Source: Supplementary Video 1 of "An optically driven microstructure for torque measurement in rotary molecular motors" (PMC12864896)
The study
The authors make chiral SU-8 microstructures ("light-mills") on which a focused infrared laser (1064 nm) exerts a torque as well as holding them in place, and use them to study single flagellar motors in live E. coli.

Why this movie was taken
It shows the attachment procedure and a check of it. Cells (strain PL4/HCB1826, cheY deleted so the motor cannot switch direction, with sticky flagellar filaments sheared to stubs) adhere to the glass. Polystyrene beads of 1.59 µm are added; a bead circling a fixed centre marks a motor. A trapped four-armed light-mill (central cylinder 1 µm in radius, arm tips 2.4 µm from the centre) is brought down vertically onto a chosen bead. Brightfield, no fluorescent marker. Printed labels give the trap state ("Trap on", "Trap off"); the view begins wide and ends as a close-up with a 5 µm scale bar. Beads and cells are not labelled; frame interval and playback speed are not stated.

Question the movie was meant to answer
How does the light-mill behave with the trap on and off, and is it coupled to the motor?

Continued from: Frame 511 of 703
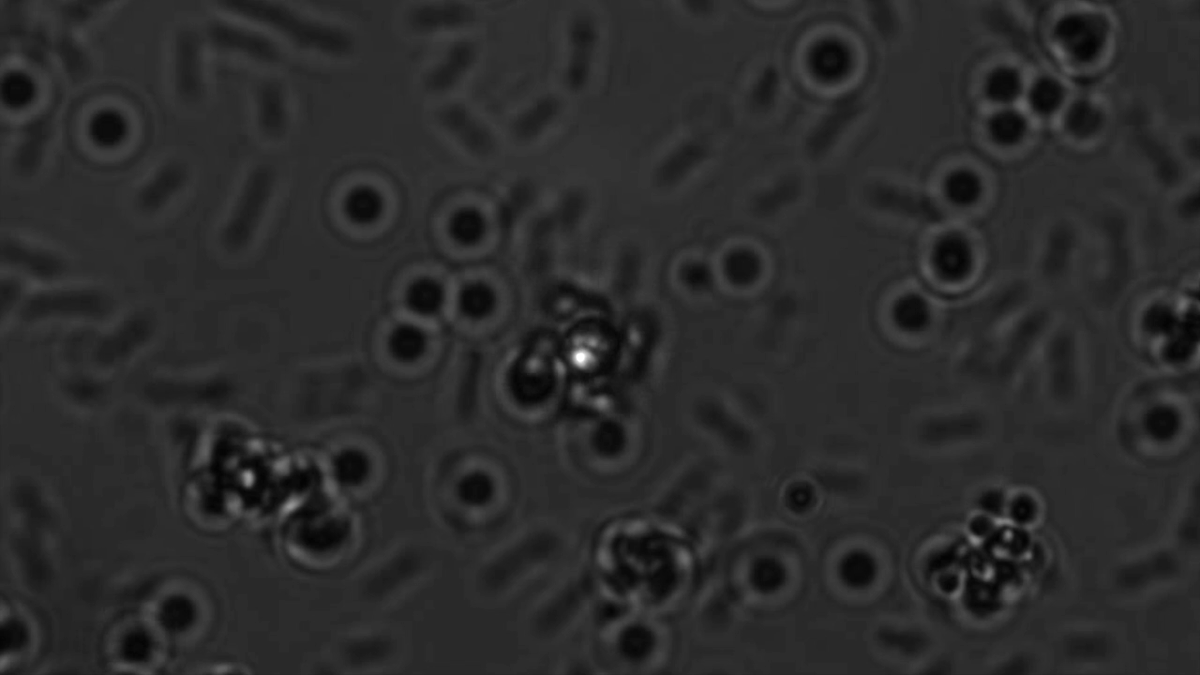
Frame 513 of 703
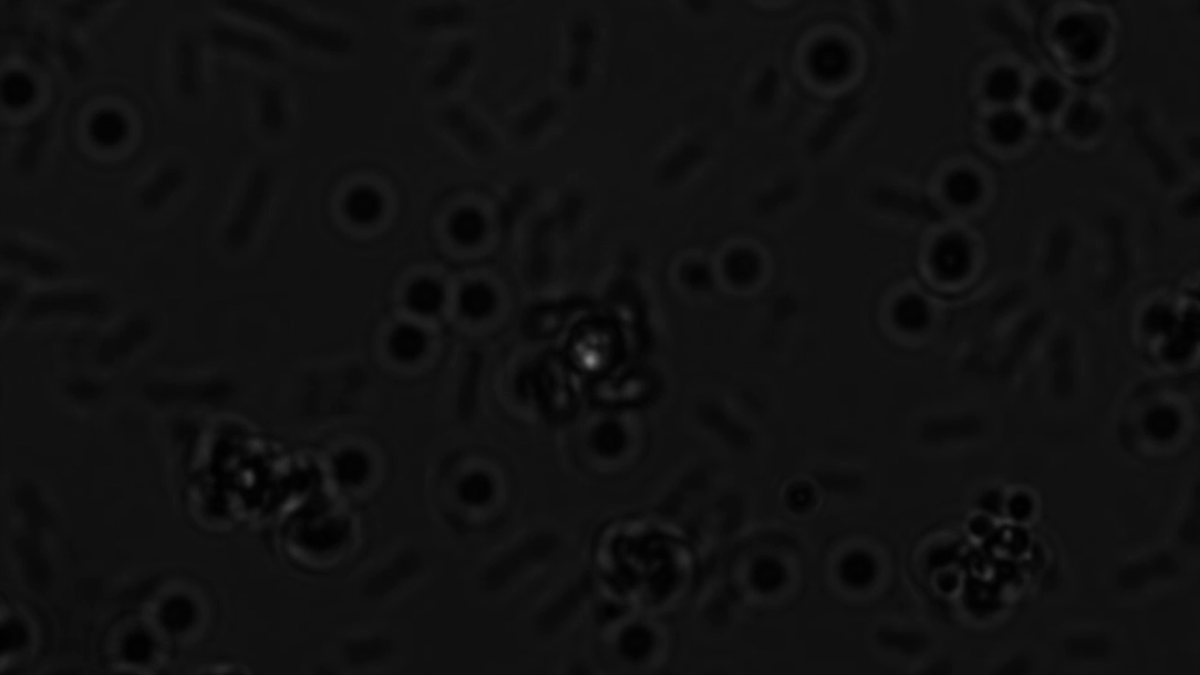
The flagellar motor is very probably still turning the light-mill in the same counterclockwise sense as displayed. All four arms advance together by about 32°, just what a loop every 22 frames predicts for this time. The arm beside the neighbouring stuck bead sweeps down over it and the turn goes on, so that bead still offers no lasting obstruction.

The bright spot in the core moves around the cylinder by 20-30°, while the axis itself shifts only about 0.2 µm. The tilt therefore seems to turn with the mill, as expected if the hidden bead is fixed to it and swings on a flexible hook and stub. Surrounding cells and beads do not move.

The scene is still fading out and carries no label, so the trap is only presumed to be off, and the dimming does not mean the motor is stopping.

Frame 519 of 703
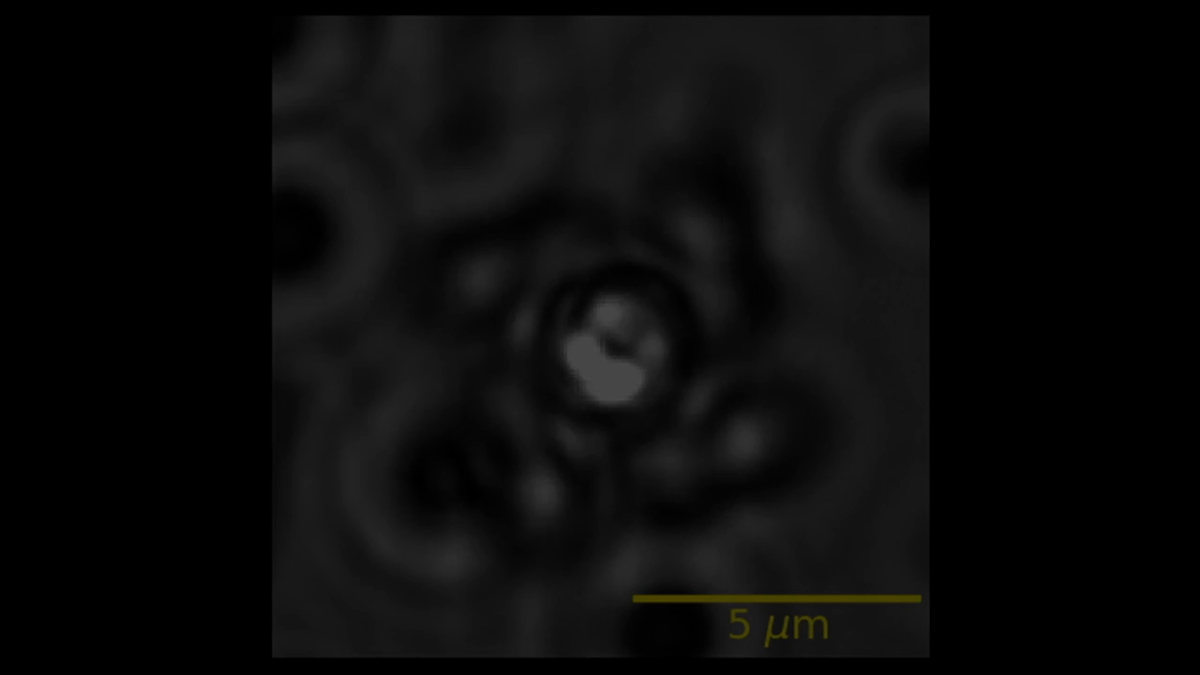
The light-mill still appears tethered to the motor it was lowered onto, but this interval cannot show how far the motor turned. The movie has cut to a close-up, so the arms' new orientation may come from another moment and cannot be read as a rotation step.

The site is recognisably the same: the stuck neighbouring bead lies beside an arm, with another bead just beyond the mill. The mill remains centred at nearly the same place among them, as expected if a bead, filament stub and flexible hook hold it to a cell.

The brightest part of the core forms a crescent to one side, while the four arms remain recognisable. This fits a slight tilt over an off-axis bead, though the mill's own optics contribute and the image is still fading in. The hidden bead and its motor remain invisible. With no trap label, a single view cannot tell whether motor torque or the laser is setting the mill's orientation.

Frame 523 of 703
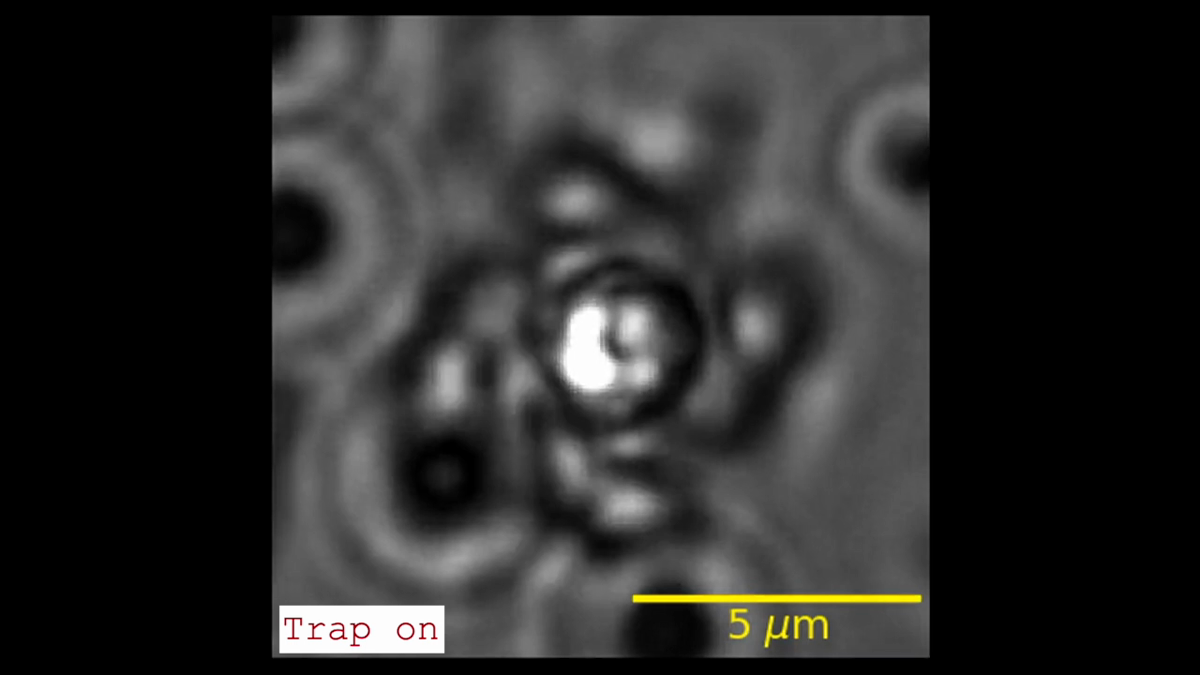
The trap is now labelled on, so two torques can act on the light-mill: the laser's and the flagellar motor's. This interval cannot separate them. The mill turns, but its direction is unresolved: the arms move unevenly, by about 10° and then 30-40° counterclockwise, or by the equivalent 80° and then 50-60° clockwise, and fourfold symmetry allows both. The core's bright crescent shifts from lower left to left, which would be clockwise. Uneven turning is unlike the even pace of the trap-off clip and suggests that the laser now adds an orientation-dependent torque.

The mill's axis moves only about 0.1-0.2 µm, less than the roughly 0.5 µm-radius loop seen with the trap off, as expected if the optical restoring force opposes the off-axis swing of the hidden bead, hook and stub. A few views cover too little of a turn to prove it. The core remains lopsided, so some tilt probably persists, though the tilt or the mill's optics could also move the crescent without following rotation. The neighbouring bead stays put as an arm uncovers it.

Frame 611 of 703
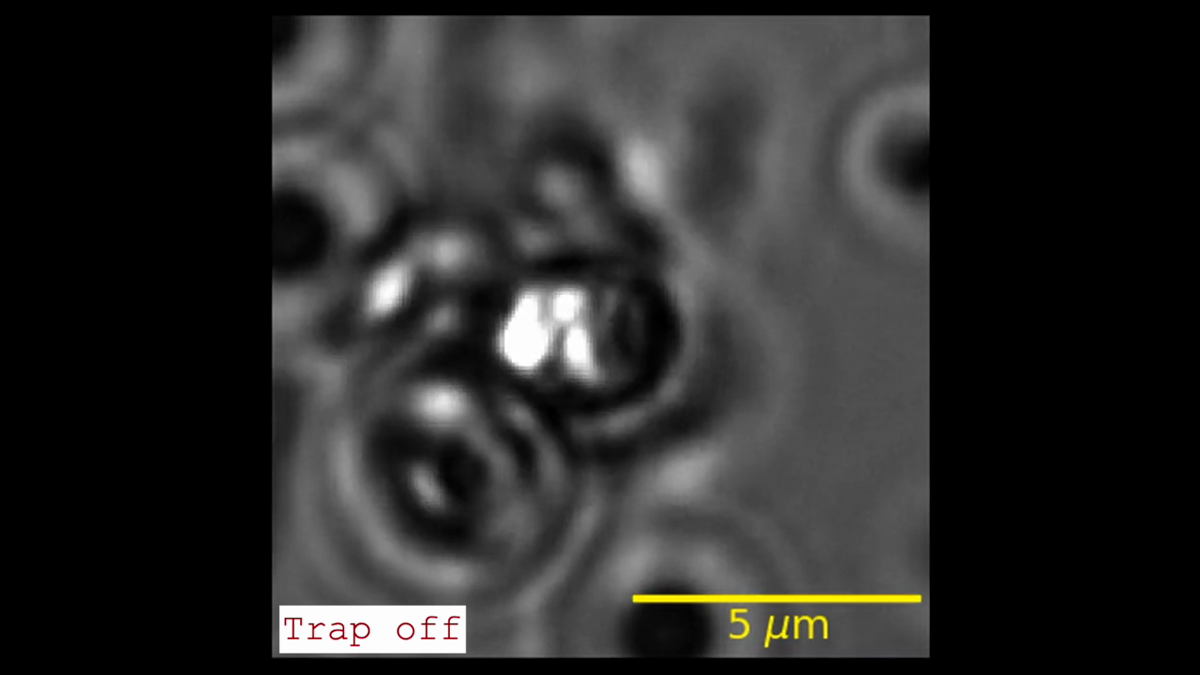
The laser drives the motor-tethered light-mill and holds it nearly upright; switching it off lets the mill swing, tilt and turn the other way as displayed. With the trap on, the mill's axis stays within about 0.15 µm. Slight differences between the arms show that it returns to the same position about every ten frames, by steps averaging 70° clockwise as displayed per two frames, or 290° counterclockwise if it turns faster than the frames show. The steps are uneven, roughly 50-85°, so torque varies with orientation. At times the core shows four almost equal bright spots, so the mill comes close to upright. When it is lopsided, its brighter side is left or below, perhaps because the trap and the hidden pivot are slightly misaligned.

The label changes to trap off at about frame 603. Within a few frames the mill's axis shifts by roughly 0.7 µm, its round core looks elongated, and the arm on the far side nearly fades from view, all signs of strong tilt. The arms now advance in small counterclockwise steps of about 15-20°. It stays at the site, as expected if the off-axis bead, stub and flexible hook hold it there. The change of pace at release means that the laser, not the motor alone, set the trapped rotation; the release is the motor's, very probably.

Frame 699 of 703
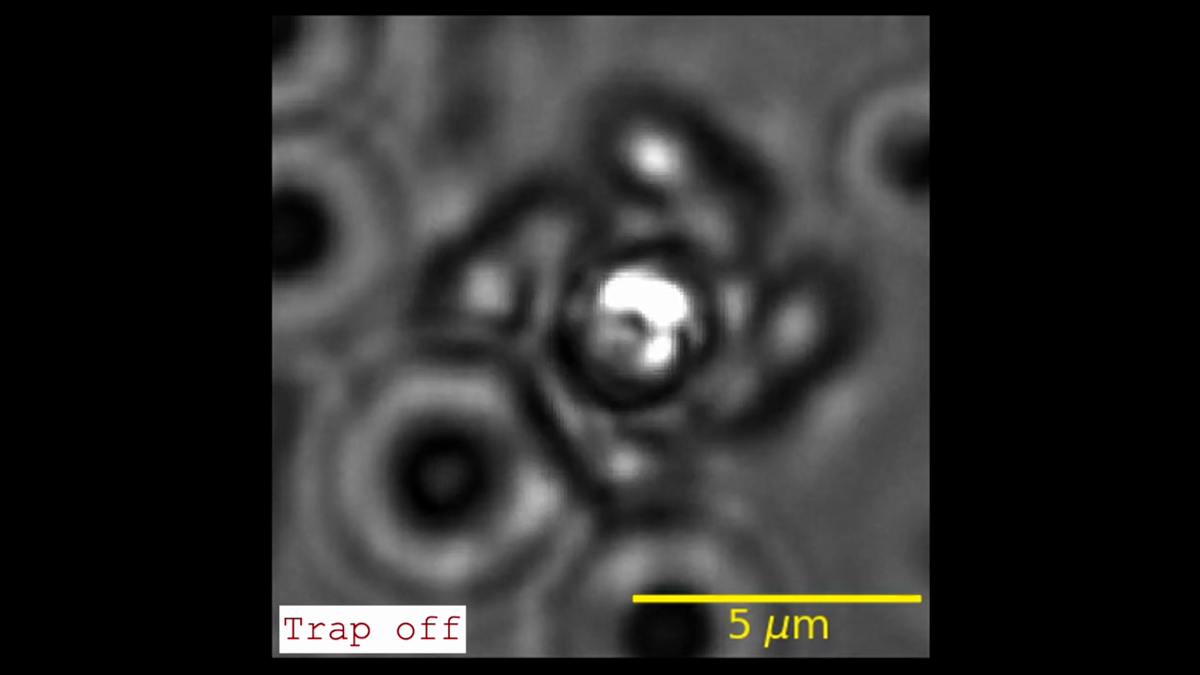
The flagellar motor is very probably still driving the light-mill with the trap off. The mill's axis passes in order through the left, bottom, right and top of a loop roughly 0.6 µm in radius, covering about one and a half loops counterclockwise as displayed. The core's bright side moves around in the same order and period, so the tilt follows the orbit, as expected if an off-axis bead swings on a flexible hook and stub. The tilt is deepest soon after release, when the mill leans over the neighbouring bead, and eases later.

The order repeats without a clear reversal and the mill does not drift away, which fits a CheY-less motor and makes random wobble unlikely. Once the tilt eases, the arms advance by small, even steps of about 13-14° every two frames, so skipped turns are not needed to explain the pace.

A loop takes about 55 frames, against 22 before, and the arm steps differ by the same factor. Slower playback or a real slowing could explain this, so it gives no motor speed. The neighbouring bead stays put as arms pass over it. Together with the steadier axis and different rotation under the trap, this supports coupling to the motor, though not its torque.

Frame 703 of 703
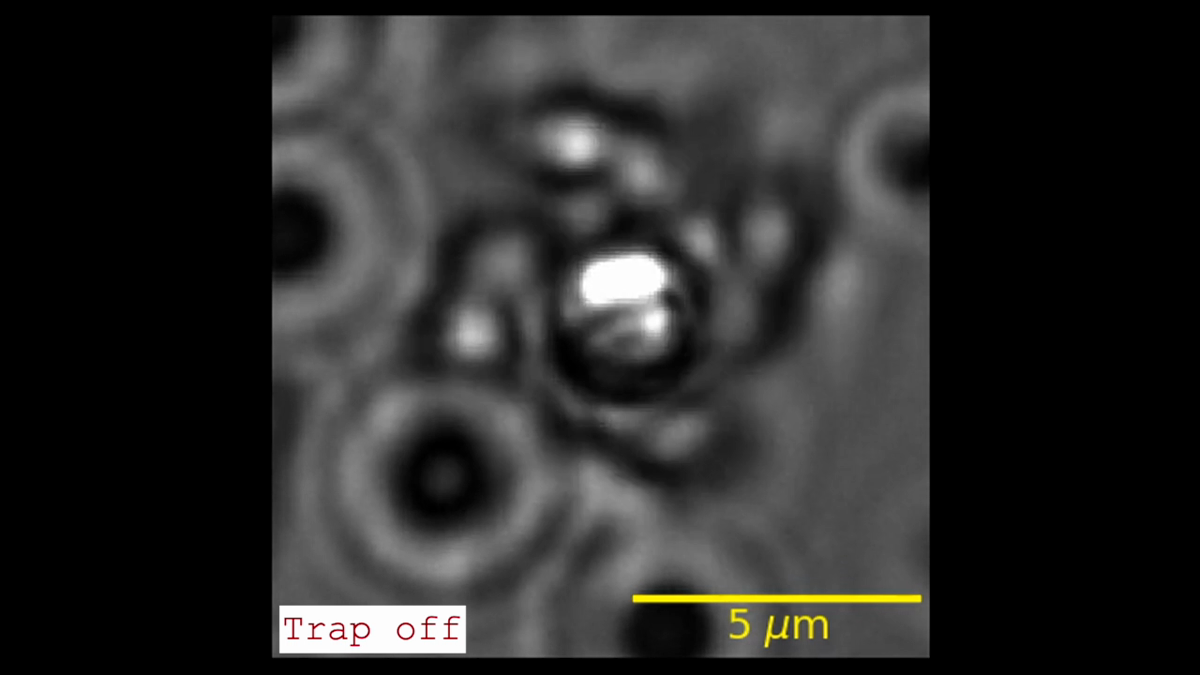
The flagellar motor is very probably still carrying the light-mill counterclockwise as displayed. With the trap off, all four arms advance together by about 25° in four frames. The core's bright side turns the same way, and the axis moves about 0.3 µm along the top of its loop. That pace predicts a full turn in about 55 frames, matching the loop measured before, so the motor is turning steadily to the end.

The neighbouring stuck bead holds its place as one arm clears it and another approaches. Orbit, tilt and arms moving together fit a mill stuck off-axis to the hidden bead on its hook and stub.

The movie thus ends with strong evidence of coupling to a CheY-less motor. With the trap on, the mill turned at a different pace, so the laser torque was acting too, but the sizes of the two torques are not separated, and without a time base the movie gives no torque value.

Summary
Each stuck E. coli cell anchors flagellar motors whose torque passes through hook and filament stub to any attached bead. Proton flow through the stators drives them (known from other work, PMC4030992), and without CheY they should not reverse. At first one bead moves on a ring about 0.1 µm in radius while its neighbours stay still, so it probably marks a working motor. Above the cells, the trapped light-mill spins freely in regular steps of about 57° clockwise as displayed per two frames, if no turns are skipped. By frame 301 the sample has been carried about 4 µm, bringing that bead under the mill's axis. As the mill is lowered (frames 349-389), its step falls to an irregular 19° or so, and in frames 425-441 it stands still. Released at about frame 439, it turns counterclockwise as displayed, 33° per two frames, its axis following an ordered loop. In the close-up, the trap again holds the axis steady and drives a different rotation (frames 523-601); released at about 603, the mill tilts and circles counterclockwise to the end. The motor is very probably carrying it. Lengths here use the mill's stated size; the printed bar would make them about 1.4 times larger.

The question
Largely answered. With the trap on, the mill turns about an axis steady to about 0.15 µm and stays nearly upright. Slight differences between its arms show steps of about 57° (free) and 70° (coupled, close-up) clockwise per two frames, or 303° and 290° counterclockwise; sampling leaves the true sense and speed open, but neither matches the motor alone. With the trap off, the mill neither drifts away nor stops: it tilts and circles a loop about 0.5-0.6 µm in radius, in one sense, with arms and tilt in step. This is strong evidence of coupling, shown best at the two releases. The movie includes no stopped-motor control, and without a time base gives no torque.

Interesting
First, the bright core shifts with the orbit when released, so tilt follows motor angle. This could mean that hook and stub bend under an off-axis load. I am confident of the pattern, less of the cause. Stiffened hooks or different stub lengths, with three-dimensional tracking, would test it.

Second, the coupled mill stops for about 18 frames before the first release while a bead elsewhere still jiggles. Laser and motor torque may balance there, as in magnetic tweezers, where a balancing torque stalls the motor (PMC5339722); a caught arm or changed laser power is also possible. I am sure of the stop, unsure of its cause. Also, lowering changed the trapped step by about 33°, close to the released motor's own rate. Stepping the laser power with fast imaging, and repeating on a motor-paralysed (motA) strain, would test both.

Third, a released loop takes about 22 frames in the wide view but 55 in the close-up. Playback is the simplest explanation; loss of stator units, laser damage or greater drag near the surface would be biological or physical ones. My confidence in real slowing is low. Raw timestamps and repeated trap cycles, looking for stepwise speed changes, would test it.

